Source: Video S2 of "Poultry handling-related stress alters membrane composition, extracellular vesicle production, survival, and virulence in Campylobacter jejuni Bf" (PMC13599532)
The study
The authors expose this aerotolerant clinical strain to consecutive stresses imitating poultry slaughter and study the cells and the extracellular vesicles they release. Cultures in BHI broth are put at 50°C for 5 min, then in a −20°C freezer for 4 min, then given oxygen with a syringe and kept open to air at 4°C.

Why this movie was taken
It shows cells 4 h after the combined thermal and oxidative stress. The companion Video S1 shows cells grown under microaerophilic conditions without stress. It is a single view of 66 frames, 512 by 512 pixels. The text describes phase-contrast microscopy of cells in liquid with a 100× oil objective, but the caption does not name the imaging method and the purple-to-yellow colours are not explained; no fluorescent marker is mentioned for it. Frame interval, duration and scale are not stated, and no clock or scale bar is visible in the first and last frames.

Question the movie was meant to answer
What are the appearance and motility of the cells 4 h after the stress, for comparison with unstressed cells?

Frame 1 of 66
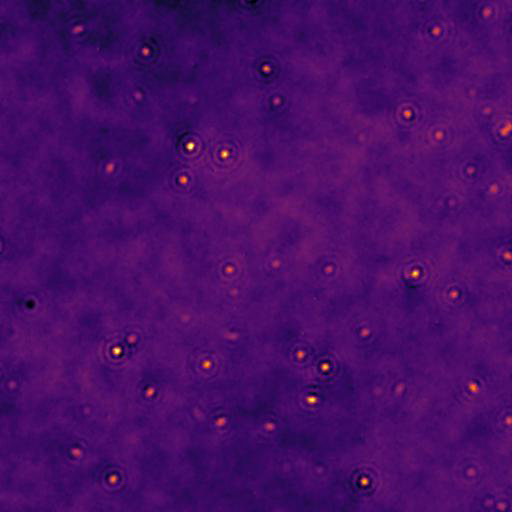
Campylobacter jejuni normally lives as a slender, spiral rod with a flagellum at one or both poles. Proton-driven motors turn these filaments, and the helical body helps the cell corkscrew through gut mucus, steered by chemoreceptors. As a microaerophile it needs some oxygen but is easily damaged by reactive oxygen species; strain Bf tolerates air unusually well. Here the cells have been heated, chilled and then exposed to air at 4°C, which can be expected to strain proteins, membranes and respiration together. The movie asks whether, four hours on, they still have their shape and can still swim.

Most of the bodies in this field are separate and compact, nearly round, with only a few slightly elongated and no clear spirals. That would fit rounding into the coccoid form, which in other work accompanies ageing and stress in this species, through remodelling of peptidoglycan. But many bodies are ringed by diffraction, so rods seen end-on or out of focus could look the same, and some of the faintest may be debris or vesicles. The spread of brightness probably reflects depth in the liquid, and says nothing reliable about viability. The cells are dispersed, with little clumping. Motility cannot be judged yet: swimming would show as directed runs, Brownian motion as small random jitter.

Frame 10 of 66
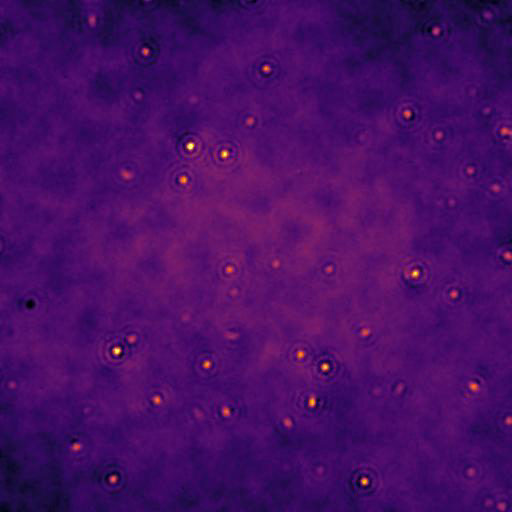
The field splits into two populations: most bodies are held in place, while a minority wander freely, with little sign of swimming. The fixed bodies return to the same spot throughout without even thermal jitter, so they are probably stuck to the glass, although some could be dirt in the optical path.

The mobile bodies end only one or a few body lengths away, each in its own direction, so bulk flow is not carrying them. Several double back, and their outlines change from round to elongated as they tumble. That favours Brownian motion over flagella-driven runs, although two or three moved more steadily, and weak propulsion remains possible without a known frame interval. Low motor power, damaged flagella or cold would all fit.

One bright body near a fixed pair swings its long axis while staying put, probably a short rod tethered at one point. Such turning weakens my reading of rounding: some round outlines are rods seen end-on.

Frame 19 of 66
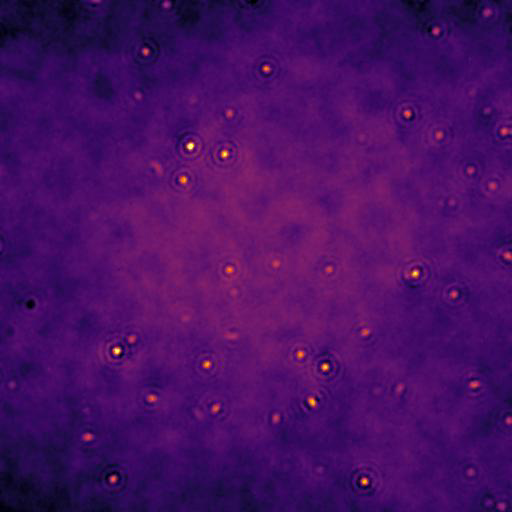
The free cells keep wandering without showing sustained swimming, and their paths now argue more strongly for Brownian motion. A faint cell beside the bright trio made the largest net move, a few body lengths, but it zigzagged on the way. A neighbour above the trio first moved one way, then reversed and ended displaced in the opposite direction. The loose cells below the fixed pair at the lower left mostly shuffled back and forth. Weak or intermittent flagellar thrust cannot be excluded without a time scale.

Several loose cells alternate between short, elongated and nearly round outlines as they turn, so they are probably still short rods, although no spiral is resolved. The tethered rod keeps swinging about its attachment point. A working motor can spin a cell stuck by its flagellum, but thermal rocking would also do this, and no steady rotation can be read here.

The attached majority has not moved or visibly detached, so adhesion, rather than loss of motor function, could explain much of the stillness.

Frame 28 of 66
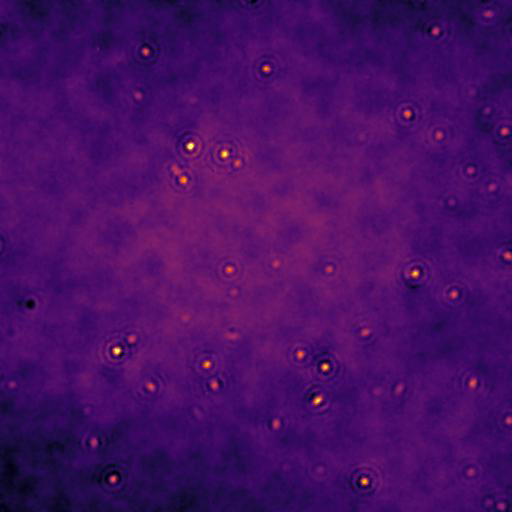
The free cells are still mostly diffusing, but one now follows a more directed path than I had seen, so weak swimming deserves slightly more weight than I gave it. The neighbour above the bright trio curves down past its right-hand cell, covering about four to five body lengths, then nearly stalls just beyond it. A faltering flagellar motor could do this, but so could a chance persistent stretch of Brownian motion. The faint cell left of the trio first drifts in between its members, then turns toward the lowest one. Both mobile cells end close to attached ones, though closeness in this projection does not show contact.

Below the fixed pair, two loose cells shift the same way while a third ends displaced the opposite way, so uniform flow explains these moves poorly. The tethered rod has flipped its tilt without leaving its spot, again readable as thermal rocking or motor-driven turning. The attached majority remains in place, so its motor activity stays untested.

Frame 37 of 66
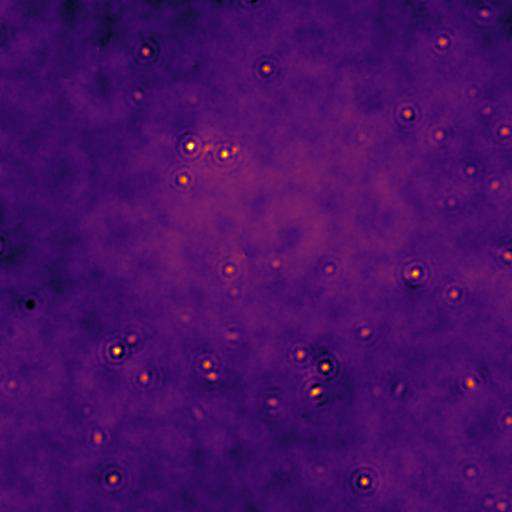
The system's main event is that one attached cell lets go. A compact cell near the top right, held in exactly one place until now, comes loose around frame 32 and then wanders, ending about one body length away. Attachment can therefore be reversible, and at least this body was a cell rather than dirt. Once free it takes short, turning steps and makes no run, so adhesion alone was not hiding a vigorous motor in it.

The cell that raised my suspicion of propulsion has lost its direction. It now hovers beside the trio's right-hand cell, so its earlier run was probably a chance persistent stretch. The faint cell near the trio's lowest member instead crosses toward the gap between the upper two, about four body lengths, with a step back on the way.

Several free cells in the lower half, including the rod I called tethered, end displaced the same way, while the newly freed cell goes the opposite way, so any fluid drift is local. That rod shifts nearly a body length after holding its place, so its attachment is probably loose. The other attached bodies have not moved.

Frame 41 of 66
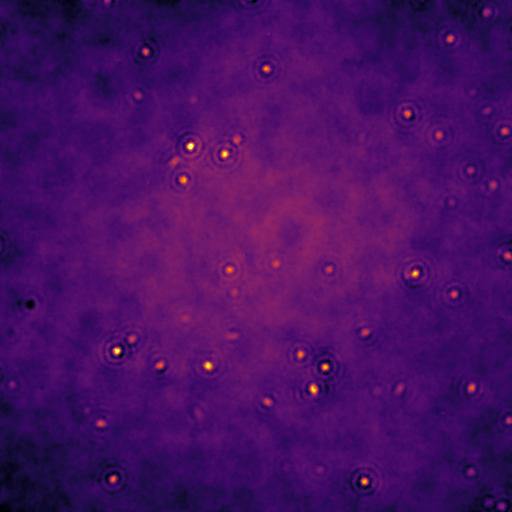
The free cells still show no sustained swimming, but the faint cell in the trio makes its fastest move in these latest frames. It lingers in the gap between the upper two members, covers about three to four body lengths in two successive frame steps under the upper-left one, then stalls on the far side. A brief motor burst or a chance Brownian excursion would both fit, whereas its neighbour, beside the right-hand member, only hovers within a body length or two.

Below the attached pair, a mobile cell closes on a stationary one until they appear as a single, brighter body. They probably overlap in projection or touch; adhesion would require them to stay together.

Two loose cells in the lower left move gradually the same general way, while one at the lower right moves oppositely, so any drift is local. One of the two keeps reorienting, supporting a short rod. The attached majority stays fixed.

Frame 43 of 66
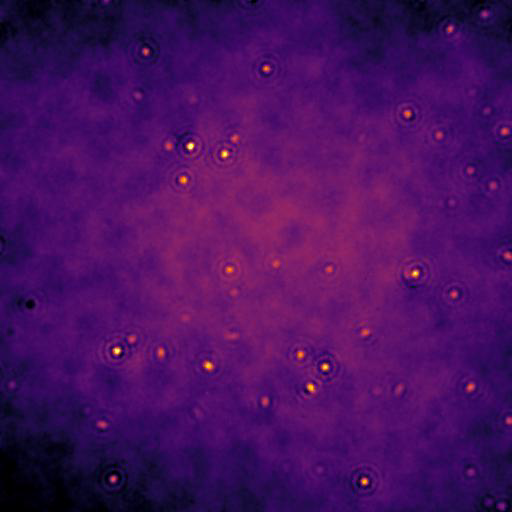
The mobile cell that closed on a stationary one is not held rigidly, because the single bright body splits into two lobes about half a body length apart, then fuses again as a slightly elongated outline. The two cells probably still pass over each other at different depths, or touch through a loose, flexible contact. This weakens any case for firm adhesion, though two frame steps are short.

The faint cell in the trio slides along the outer side of the upper-left member in two consistent steps, about one and a half body lengths in all. The loose cell beside the attached pair and a free cell near the top right shift the same way by about one length, but others barely move, so slow local drift plus diffusion explains this at least as well as flagellar thrust.

The rod I called tethered retilts with only a small shift, and another loose cell turns almost a right angle, again pointing to tumbling short rods. The attached majority is unchanged.

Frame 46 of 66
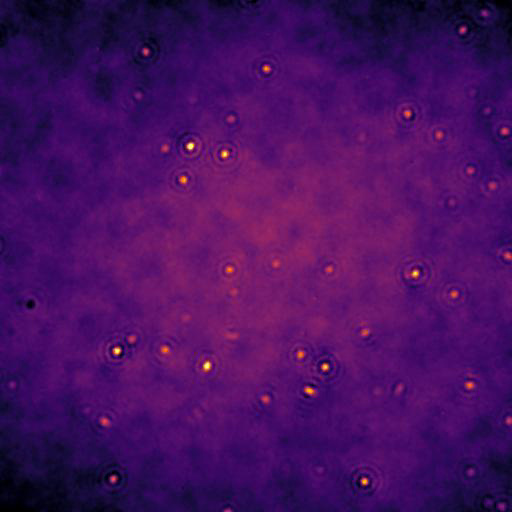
The free cells still behave mainly as diffusing short rods. The faint cell outside the trio's upper-left member drops about one and a half body lengths, then reverses within a single frame step and ends almost where it began, which weakens the case that its earlier fast slide was a motor burst. Its neighbour instead leaves the right-hand member in three steps the same way, about two body lengths in all. A free cell near the top right also keeps one general heading, roughly perpendicular to that. Weak thrust is possible, but local drift plus diffusion explains such slow moves equally well.

The paired cells separate into two lobes, merge and end as one compact bright body whose long axis has turned. Having stayed together while other free cells wandered a body length or more, they now look somewhat more likely to share a loose contact than simply to cross, though overlap at different depths remains possible.

The lower-left rod reorients at nearly every step, while the attached majority stays fixed.

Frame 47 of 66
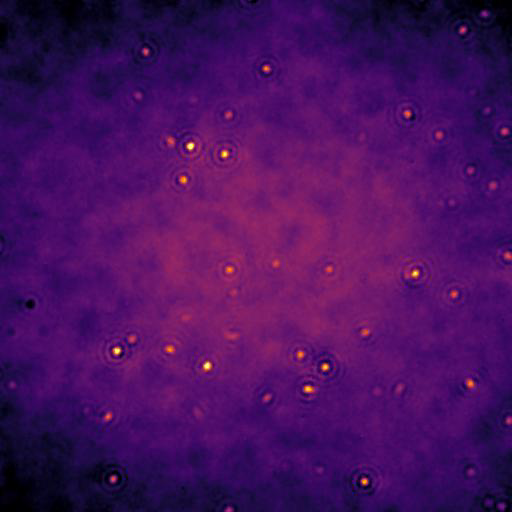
The free cells seem to be carried partly by the fluid in this single step, because most that move visibly share one general heading. The faint cell outside the trio's upper-left member goes back about one body length, closer alongside that member. Its neighbour, the lower-left rod, the loose cell by the attached pair and a cell at the lower right make smaller moves, all with a component in a similar direction. The attached cells stay put, so the view itself has not shifted. The unequal distances suggest that diffusion adds to slow drift, and drift may deserve more weight than I gave it, though one step could align by chance. None of these moves requires flagellar thrust.

The faint cell also brightens and sharpens, probably because it changes depth or orientation as it moves. The paired cells remain one bright, elongated body with its axis turned slightly, which still fits a loose contact without excluding overlap.

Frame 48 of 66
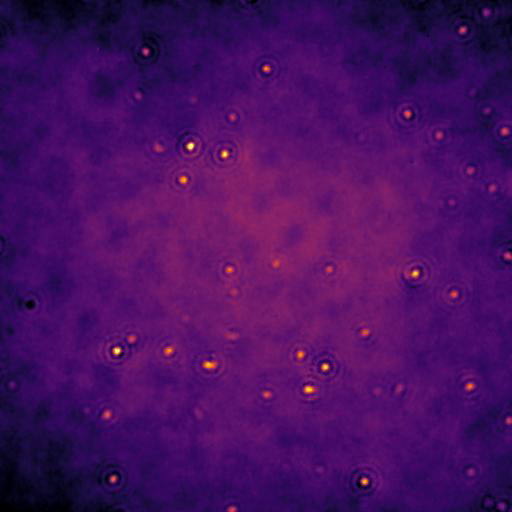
The free cells lose the shared heading they had in the previous step, so I gave drift too much weight from that single alignment; diffusion again explains most of the movement. The faint cell outside the trio's upper-left member reverses and moves about one and a half body lengths away. Its neighbour shifts only about half a length, toward the trio's right-hand member. The lower-left rod and a cell at the lower right also make small moves, in roughly opposite directions. Such unequal, scattered steps need no flagellar thrust, although weak or intermittent motor activity remains possible.

The faint cell also dims and blurs, probably because it leaves the focal plane or turns, so its brightness says little about its health. The paired cells open into two unequal lobes again, their partial overlap persisting. This still fits a loose contact, but cells passing at different depths could look the same. The attached majority stays fixed.

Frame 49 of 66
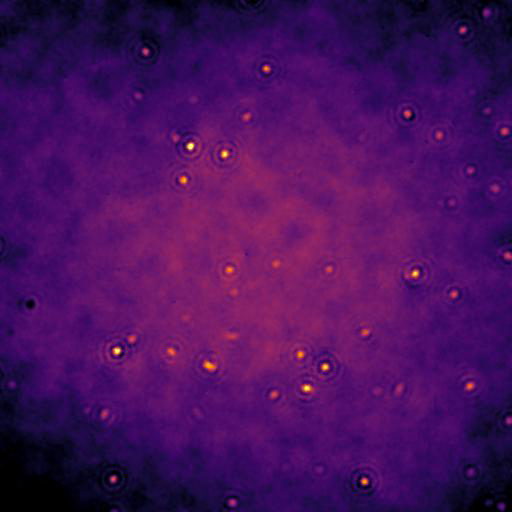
The free cells still move like short rods jostled by the fluid, and the faint cell beside the trio's upper-left member shows this best. It reverses for the third step running, coming back about two body lengths to lie alongside that member. Such back-and-forth favours Brownian motion. Flagellar reversals could look similar, but nothing here shows a sustained run between turns.

Its neighbour travels one to two lengths past the upper side of the trio's right-hand member, and a loose cell in the lower middle shifts a shorter distance the same way. The lower-left rod and the rod I once called tethered edge slightly the opposite way, so shared drift can account for only part of this.

The paired cells stay joined as one bright body while its long axis tilts, again fitting a loose contact, although overlap is still possible. The loose cell between them and the lower-left attached pair turns sharply, nearly in place, as a tumbling rod would. The attached majority stays fixed.

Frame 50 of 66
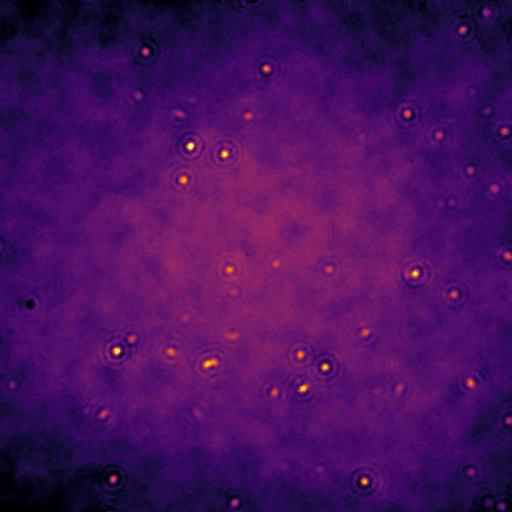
The free cells still behave as passively jostled rods, and the faint cell by the trio's upper-left member makes the largest move. It leaves that member again, covering nearly three body lengths away from the trio's lowest member. At its new position it looks elongated across its path rather than along it. A polar flagellum would normally push a rod along its long axis, so this slightly favours diffusion, although the cell is blurred and could have turned between frames. Its neighbour barely moves, so the step was not shared flow.

The cell near the top right, which had come loose and wandered, has now held one spot since frame 46, without the jitter of the other free cells. It has probably stuck again, so cells seem able to exchange between the surface and the liquid.

The paired cells open into two close lobes, and their common axis swings through a large angle while their centre hardly shifts. This fits a loose, flexible contact better than simple crossing, though overlap at different depths is still possible. The rod I once called tethered tilts and shifts by less than a body length, and the lower-left rod also turns, as tumbling cells would. The other attached bodies are unchanged.

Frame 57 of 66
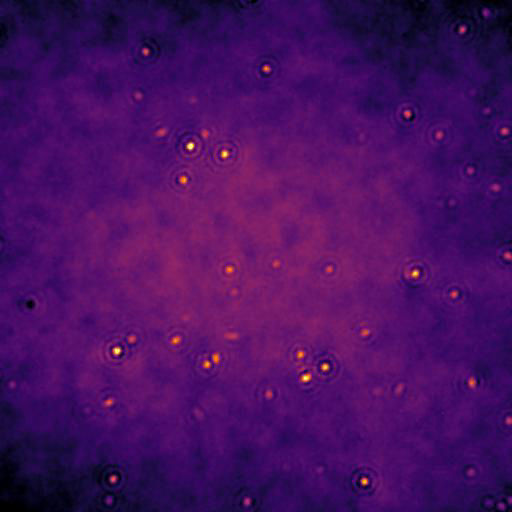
The free cells still wander without a clear swimming run, but the trio's neighbour again shows a persistent stretch. It drops toward the right-hand member, then moves sideways and down into the gap between the upper two, about five body lengths overall. The faint cell meanwhile shuttles away from and back toward the upper-left member before moving off again. Such different paths so close together rule out simple shared flow; chance diffusion is enough, though weak thrust could help the neighbour.

The paired cells open to more than a body length, then partly close again. Only one moves while the other keeps its place, so my loose-contact reading now looks weaker: a free cell may be diffusing near an attached one, although a flexible link could also return it.

The rod I once called tethered shifts about one length toward the attached cells beside it, then mostly turns there, probably loosely held or hindered by the surface. The lower-left rod and the loose cell by the attached pair end displaced a similar way, so local drift may contribute. The cell that stuck again near the top right has not moved, which strengthens the case for re-attachment, and the attached majority is unchanged.

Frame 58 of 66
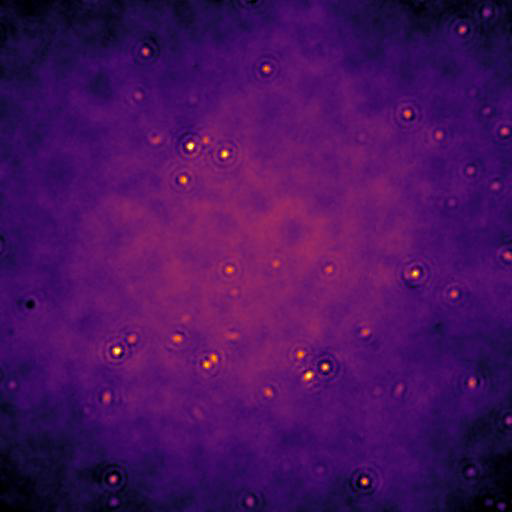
The free cells again take small, scattered steps that diffusion can explain, with no swimming run. The faint cell beside the trio's upper-left member and its neighbour both shift down by a little under one body length, which takes the neighbour deeper into the gap between the upper two. Its persistent stretch therefore continues slightly, but its companion's similar move makes shared local drift as plausible as weak thrust. In the lower half, the lower-left rod moves the other way, as do several cells by smaller amounts, so one uniform flow does not fit.

The lower-left rod also turns from lying nearly sideways to nearly upright, as a tumbling short rod would. The rod I once called tethered edges closer to the attached cell beside it and retilts slightly, still compatible with loose or surface-hindered motion. The mobile member of the pair moves only marginally nearer its stationary partner, which does not settle whether they are linked. The attached majority is unchanged.

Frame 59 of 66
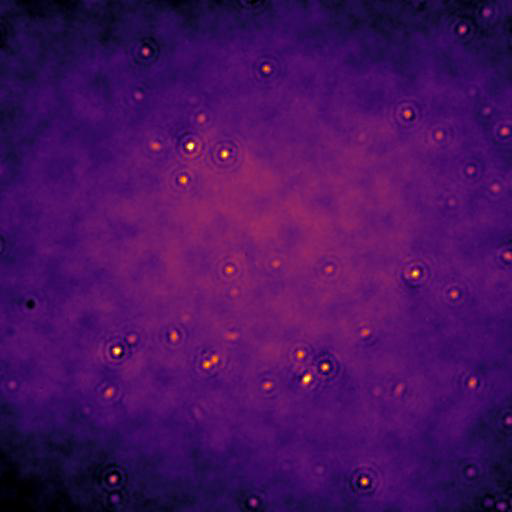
The trio's neighbour abruptly loses the persistence I had noted. In one step it leaves the gap between the upper two members and jumps about two to three body lengths back up, clear of both. This is one of the larger single steps so far. A brief flagellar burst with a reversal could produce it, but so could a large Brownian excursion, and no sustained run links it to the earlier path. The faint cell just across the upper-left member meanwhile moves the opposite way by under a body length, so shared flow does not explain the jump.

In the lower half, the loose cell by the attached pair swings from nearly sideways to nearly upright, and the lower-left rod retilts, as tumbling short rods would. The rod I once called tethered edges away from its attached neighbours, reversing its recent approach and fitting loose confinement. The paired cells barely change and the attached majority stays fixed.

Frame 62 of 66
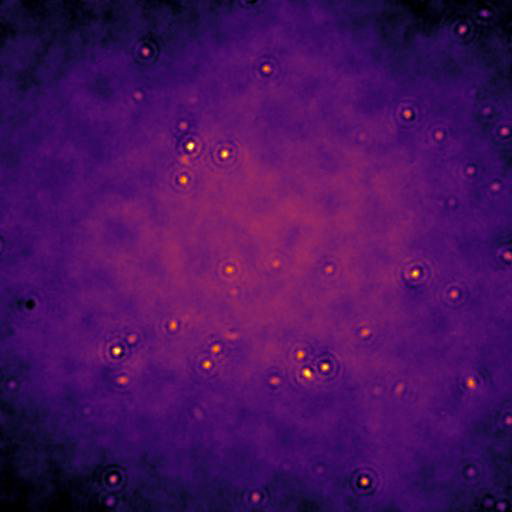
The free cells in the lower half now drift partly together, so local fluid movement probably adds to their diffusion. The lower-left rod, the loose cell by the attached pair, the mobile member of the other pair and a cell in the lower middle all end displaced upward, by one to two body lengths. The lower-left rod travels roughly along its own long axis at first, as a weakly propelled cell would, but its steps shrink as it turns sideways.

The trio is not simply carried along. The faint cell makes three steps on one heading, about three body lengths, into the space between the upper-left and lowest members, while its neighbour goes up, down and then sideways. Weak thrust in the faint cell remains possible.

The paired cells separate to nearly two body lengths as one stays fixed, so my loose-contact reading is now unlikely; a free cell was probably lingering near an attached one. The attached majority is unchanged.

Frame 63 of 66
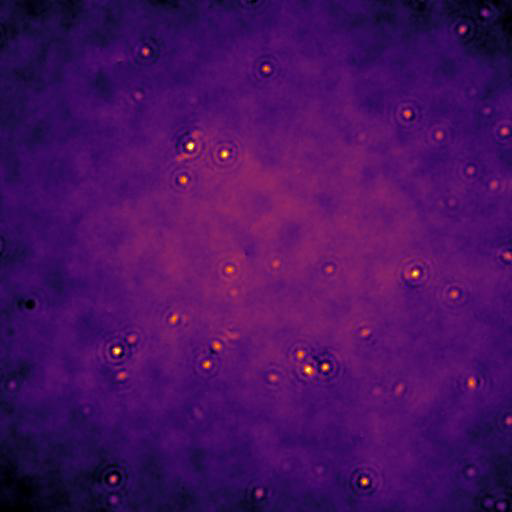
The shared upward drift in the lower half continues for another step, so slow fluid movement still seems to carry part of the free cells' motion. The loose cell by the attached pair, the lower-left rod, the mobile member of the other pair, the lower-middle cell and the rod I once called tethered all shift up by roughly a quarter to just over half a body length, as do cells near the bottom edge. Attached cells stay in place, so the view has not moved. Unequal distances and sideways components suggest diffusion on top.

The trio's neighbour goes against this trend, moving about one and a half body lengths down and sideways across the top of the upper-left member. The faint cell below that member breaks off its three-step heading and barely shifts, looking elongated sideways, which weakens the case for thrust I allowed it. The loose cell by the attached pair also retilts, as a tumbling short rod would. No swimming run appears.

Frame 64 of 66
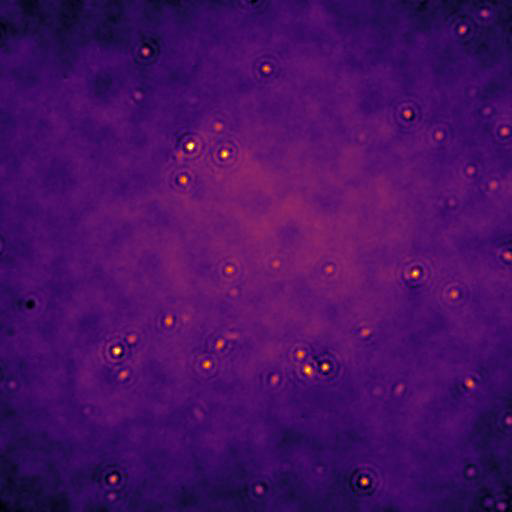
The upward drift that free cells shared in the lower half breaks up in this step, leaving mostly small, scattered moves that fit diffusion. Two cells near the bottom edge still edge up, but the rod between the attached pair and the other pair shifts sideways and slightly down by about half a body length, and the lower-middle cell dips slightly. The drift I described was therefore weak or short-lived.

The trio's neighbour makes the one large move, about two and a half body lengths. It keeps the sideways heading of its previous step and only its vertical direction changes, so in two steps it has crossed above the upper-left member to lie above the gap between the upper two. The faint cell close by barely shifts, so local flow explains the move poorly. Two steps with a common heading could be weak flagellar thrust or a chance Brownian stretch, and too few frames separate these.

The mobile member of the pair tips to the opposite slant, and the rod between the pairs turns nearly upright, again as tumbling short rods would. The attached majority is unchanged.

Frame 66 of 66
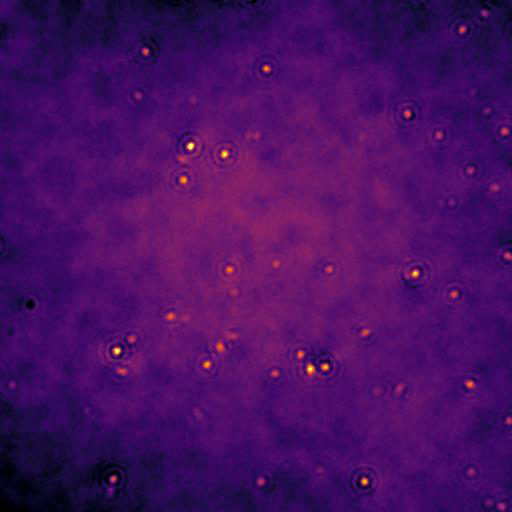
One free cell ends the movie with the most directed stretch seen, while the others are still jostled. The trio's neighbour shifts about one body length toward the right-hand member, then covers roughly three lengths past its upper side in a single step. It has kept the same sideways heading for four steps since frame 62, seven to eight body lengths in all, which is more than its earlier wandering would usually give. Weak or intermittent thrust in this cell therefore deserves more weight, though a rare Brownian stretch or local flow is not excluded. It ends faint and stretched along its path. The faint cell beside it dips toward the lowest member and returns.

The loose cell below the attached pair steepens, then swings nearly sideways, and the rod between the pairs turns from upright to sideways, supporting short rods rather than fully coccoid cells. A cell near the bottom edge keeps edging up, perhaps in residual drift.

Over the movie, then, stressed cells look compact and mostly attached, and no cell swims vigorously. Attachment leaves most motors untested, and this view alone cannot show whether stress caused it.

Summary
C. jejuni* swims with polar flagella driven by the proton motive force, so a stress that damages membranes, respiration or filaments could stop it. In this view, four hours after heating, chilling and aeration, most bodies keep the same positions from frame 1 to 66, probably stuck to the glass. About ten free cells wander and tumble, alternating between round and short elongated outlines. Attachment is not always permanent: one cell near the top right is held until frame 31, wanders for about fourteen frames without a run, then stops around frame 46 and stays put.

Five free cells in the lower half all end displaced the same way, two to nine body lengths or so, while attached neighbours stay put. They move about half a body length per frame step, with little memory of direction from step to step, so slow local drift plus diffusion explains them. The rod I called tethered is one of them, so it was not anchored. Around the attached trio, two faint cells take steps more than twice as large and mostly follow reversing, diffusion-like paths. Frame interval and scale are unknown, so I cannot give times or speeds.

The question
The comparison favours shorter and less motile cells after stress. Stressed cells appear compact, mostly dispersed and without resolved spirals (frames 1, 41, 66), but cells that turn in place (frames 43 to 50, 58, 59) are still short rods, so full coccoid conversion is not established. In other work, strain Bf cultured in air for 12 h became mostly coccoid and smaller (PMC4653858). In the unstressed companion movie, sharply focused rods look nearly twice as long as the lower free cells here, if the scales match. Some of those rods appear to shift four to five of their own lengths between frames, and others cross into focus for a single frame, as swimmers would. No stressed cell makes steps that large; the nearest candidate is the trio's neighbour, which keeps one heading over frames 62 to 66. Slower wanderers are also present without stress, with steps between those of the two stressed groups, so the frame intervals may be similar but are not given. One view per condition, at different focus and cell density, shows a difference without proving that stress caused it.

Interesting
First, roughly 40 bodies stay fixed here, against about ten in the unstressed view. Stress might make the surface stickier, through envelope changes or released vesicles, or non-swimmers may simply settle; cell density and dirt could also differ. The cell that came loose and stuck again shows that such contacts can be weak. Confidence in a stress effect is low; counting attached, membrane-stained cells on clean glass at matched density would test it.

Second, the trio's neighbour takes larger steps late in the movie and ends with its most directed stretch. It may keep an intermittent motor, or it may have moved farther from the glass and diffused faster. Confidence is low; timed tracking against a flagellum-less mutant and killed cells, with beads to subtract drift, would separate these.

Third, a cell at the lower right stays within about half a body length yet changes tilt (frames 1, 20, 33, 41, 59), and two bodies near the right edge jiggle in place similarly. They may be tethered at one point, by flagellum or body. I am moderately sure they are confined, but unsure that any motor works; fast imaging before and after a protonophore would show whether they rotate actively.

